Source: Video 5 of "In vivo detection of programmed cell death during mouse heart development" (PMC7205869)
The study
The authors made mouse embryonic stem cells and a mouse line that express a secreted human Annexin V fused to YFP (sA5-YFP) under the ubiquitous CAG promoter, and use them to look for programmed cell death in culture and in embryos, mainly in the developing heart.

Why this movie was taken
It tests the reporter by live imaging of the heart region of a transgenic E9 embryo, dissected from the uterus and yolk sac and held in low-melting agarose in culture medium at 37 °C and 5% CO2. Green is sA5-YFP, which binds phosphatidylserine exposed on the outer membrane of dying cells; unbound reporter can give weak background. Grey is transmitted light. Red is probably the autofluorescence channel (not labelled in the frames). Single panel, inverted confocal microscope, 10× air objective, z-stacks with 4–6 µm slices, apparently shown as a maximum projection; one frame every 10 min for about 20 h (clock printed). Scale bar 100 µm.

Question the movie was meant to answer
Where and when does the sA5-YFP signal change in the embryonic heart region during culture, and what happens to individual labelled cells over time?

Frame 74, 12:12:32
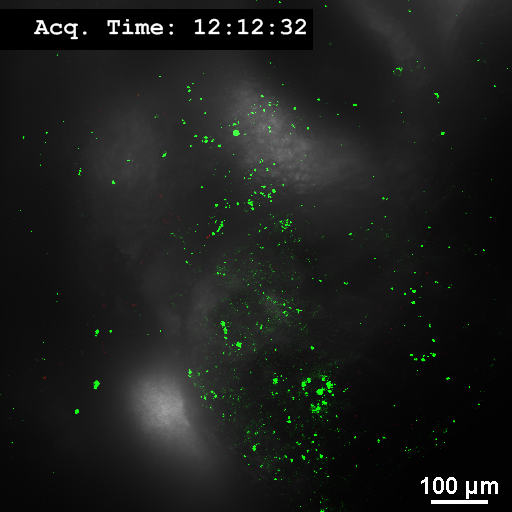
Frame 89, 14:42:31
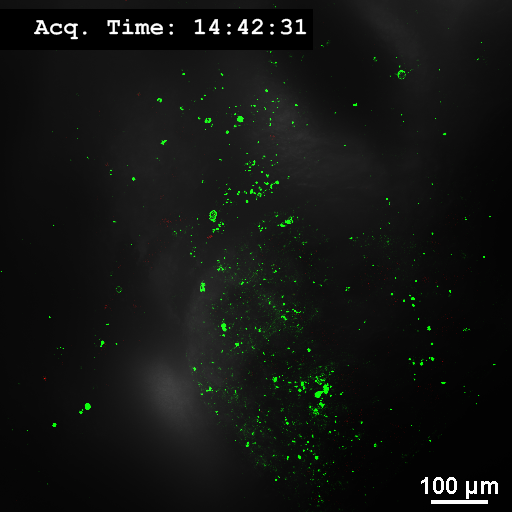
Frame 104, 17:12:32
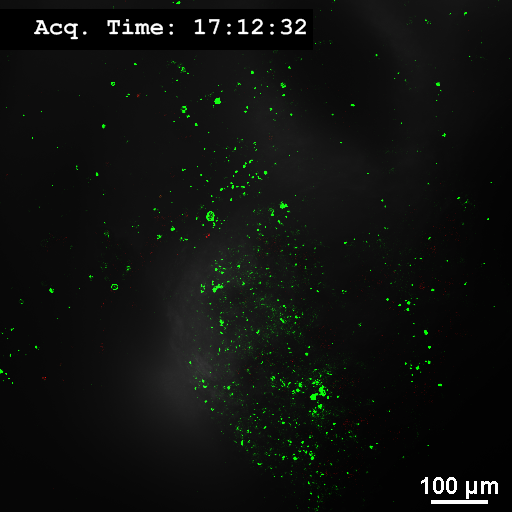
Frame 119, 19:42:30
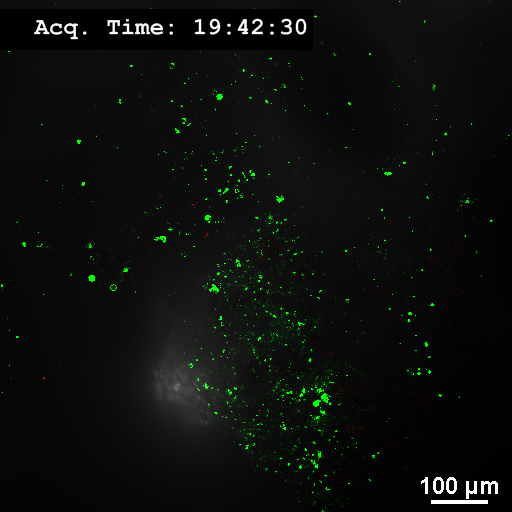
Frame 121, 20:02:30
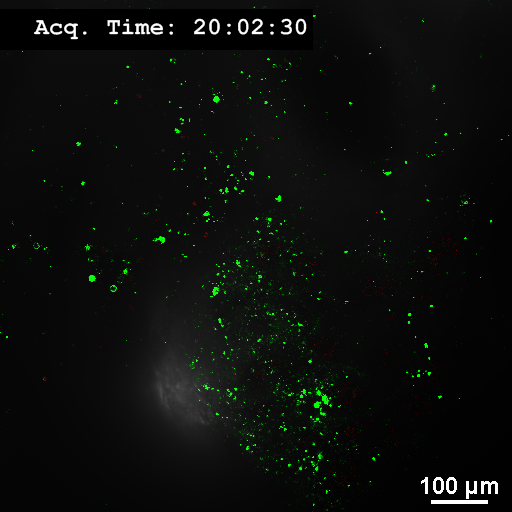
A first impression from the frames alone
A cell outline strengthens over about two hours, stays open, then collapses within one frame interval. Frames: a faint, beaded outline is visible at about 12:30, becomes a clear oval by 14:12 and a thick rim by 14:42. It is still open at 17:42 and, in the notes, at 18:02, and is a smaller dense body at 18:12. Inference: slow strengthening followed by sudden collapse suggests two steps, gradual phosphatidylserine exposure or slow reporter supply and then a discrete event. That event could be engulfment, final contraction or membrane rupture. Established knowledge: phosphatidylserine exposure in apoptosis and shrinkage are usually complete within a shorter time, so a five-hour open stage is unusual.

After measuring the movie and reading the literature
A long-lived dying-cell ring abruptly becomes compact
In one cultured mouse embryo, one cell outlined by a dying-cell marker stayed an open ring for about five and a half hours and then appeared as a smaller solid body within ten minutes; the movie cannot say whether the cell compacted, burst, was engulfed or moved out of the imaged depth.

The deciding test cannot be run: the movie is an apparent maximum projection with clipped contrast, so no single slice shows whether the cell stayed in depth, and no viability dye, caspase reporter or phagocyte label was imaged. The event is one of three large rings followed, in one embryo.

What is seen is clear. A faint outline appears at frame 76 (12:32), closes into an oval and remains an open ring until frame 109 (18:02), about 5.5 h. At frame 110 it is a solid body and stays so for all 12 remaining frames. Filled area falls from 76 to 45 px in that interval and the centre rises from 33 to 238 grey levels.

Two parts of the first account need changing. Strengthening takes about 3.5 h, not two. And the long open stage is not unusual here: a second ring is still open after about 5 h at the end of the movie, and a third, more irregular one lasts about 4.5 h before vanishing in two frames. Only the switch is peculiar to this cell.

Several measurements count against a simple sudden collapse. The ring's signal had already dropped by 24-32% over the preceding hour, its core had been partly filled around frame 100 and then cleared, and in one of two tests the 109-110 interval has the lowest local correlation and largest local shift of nine pairs. In favour, the centre moves only 0.8-1.0 px, the blurred neighbourhood matches at zero shift, and a cap of the same shell should be dim, not saturated. I put a real change of this object at about 75%, and a depth change at about 20%.

Cause is untested. Compaction, permeabilisation and engulfment all fit. Slow brightening need not mean slow phosphatidylserine exposure, since the reporter is secreted and can accumulate; the paper itself shows steady rises over hours.

The nearest paper is the source. It reports ring-like labelled cells and cells staying about 6 h without engulfment. Supplementary Fig. 7 prints frames on both sides of the switch but marks and plots other cells. Corpse shrinkage inside macrophages (PMC7612538) and annexin labelling before permeabilisation (PMC5501695) are known. What is left as new is a single abrupt ring-to-solid change, not seen in the parts of five other movies inspected, one of which is a crop of this recording.

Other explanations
1) Depth shift or tilt, so only the cap of the shell remains in the stack (about 20%). For: a cap looks like a smaller filled disc; 109-110 has the lowest unblurred local correlation and largest local shift of nine pairs; the upper-right ring moves and vanishes at 94-99, so bodies do leave view. Against: the cap should be about as dim as the earlier core (18-106), not saturated, and the change does not reverse in 12 frames. Not excluded. 
2) Another body over it (under 5%). Against: a maximum projection would leave the wider ring visible; it is gone and the centre is kept. 
3) Engulfment (about 15-20%). For: corpses shrink inside fly macrophages (PMC7612538). Against: no phagocyte seen or labelled. Untested. 
4) Display clipping turning gradual filling into a jump (under 5%). For: the body at x=91, y=278 fills progressively over frames 104-112, and this ring's core had risen to 140 earlier. Against: the core was clearing before the switch, and area fell at it. 
5) Spliced or repeated frames: not indicated; printed clocks run at 10 min steps in the sheets supplied and in Video 6.

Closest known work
Nearest: PMC7205869, the source (opened, passages and figures): ring-like annexin-labelled cells, hours-long persistence and later fragmentation are the same; what is left is one ring-to-solid switch in under 10 min. 
PMC7612538 (opened, passages): fly corpses shrink after a lag inside macrophages; reporter, organism and proof of uptake differ. 
PMC5501695 (opened, passages): cultured necroptotic cells expose phosphatidylserine before permeabilisation; the two-step order is the same, but with dyes and no embryo. 
PMC8720079 and PMC5261025 (opened, passages): annexin-positive stage before or with later membrane permeabilisation in cultured cells; no single-ring switch in what I read. 
PMC4553390 (opened, passages): secreted annexin in zebrafish, label within minutes of ablation, engulfment of the soma in 27 min on average. 
PMC9674339 (opened, passages): secreted annexin with labelled microglia engulfing neurons in zebrafish. 
PMC5216131 and PMC6288192: search abstracts only.

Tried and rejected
Field or neighbourhood shift large enough to explain the switch: not found, but the local change at that interval is slightly raised. Overlying body: rejected as above. Same switch in other bodies: left ring never closes, upper-right ring vanishes, body at 91,278 fills gradually and grows, upper body is already filled when it becomes visible. Video 4 shows the opposite, a filled ball becoming a speckled ring gradually, and in Video 1 filled cells later look ring-like. Not used: upper-body tracking after frame 90 (lost), and the automatic ring detector (many false hits, output truncated), so rings were found by eye and 3 is not a full census.

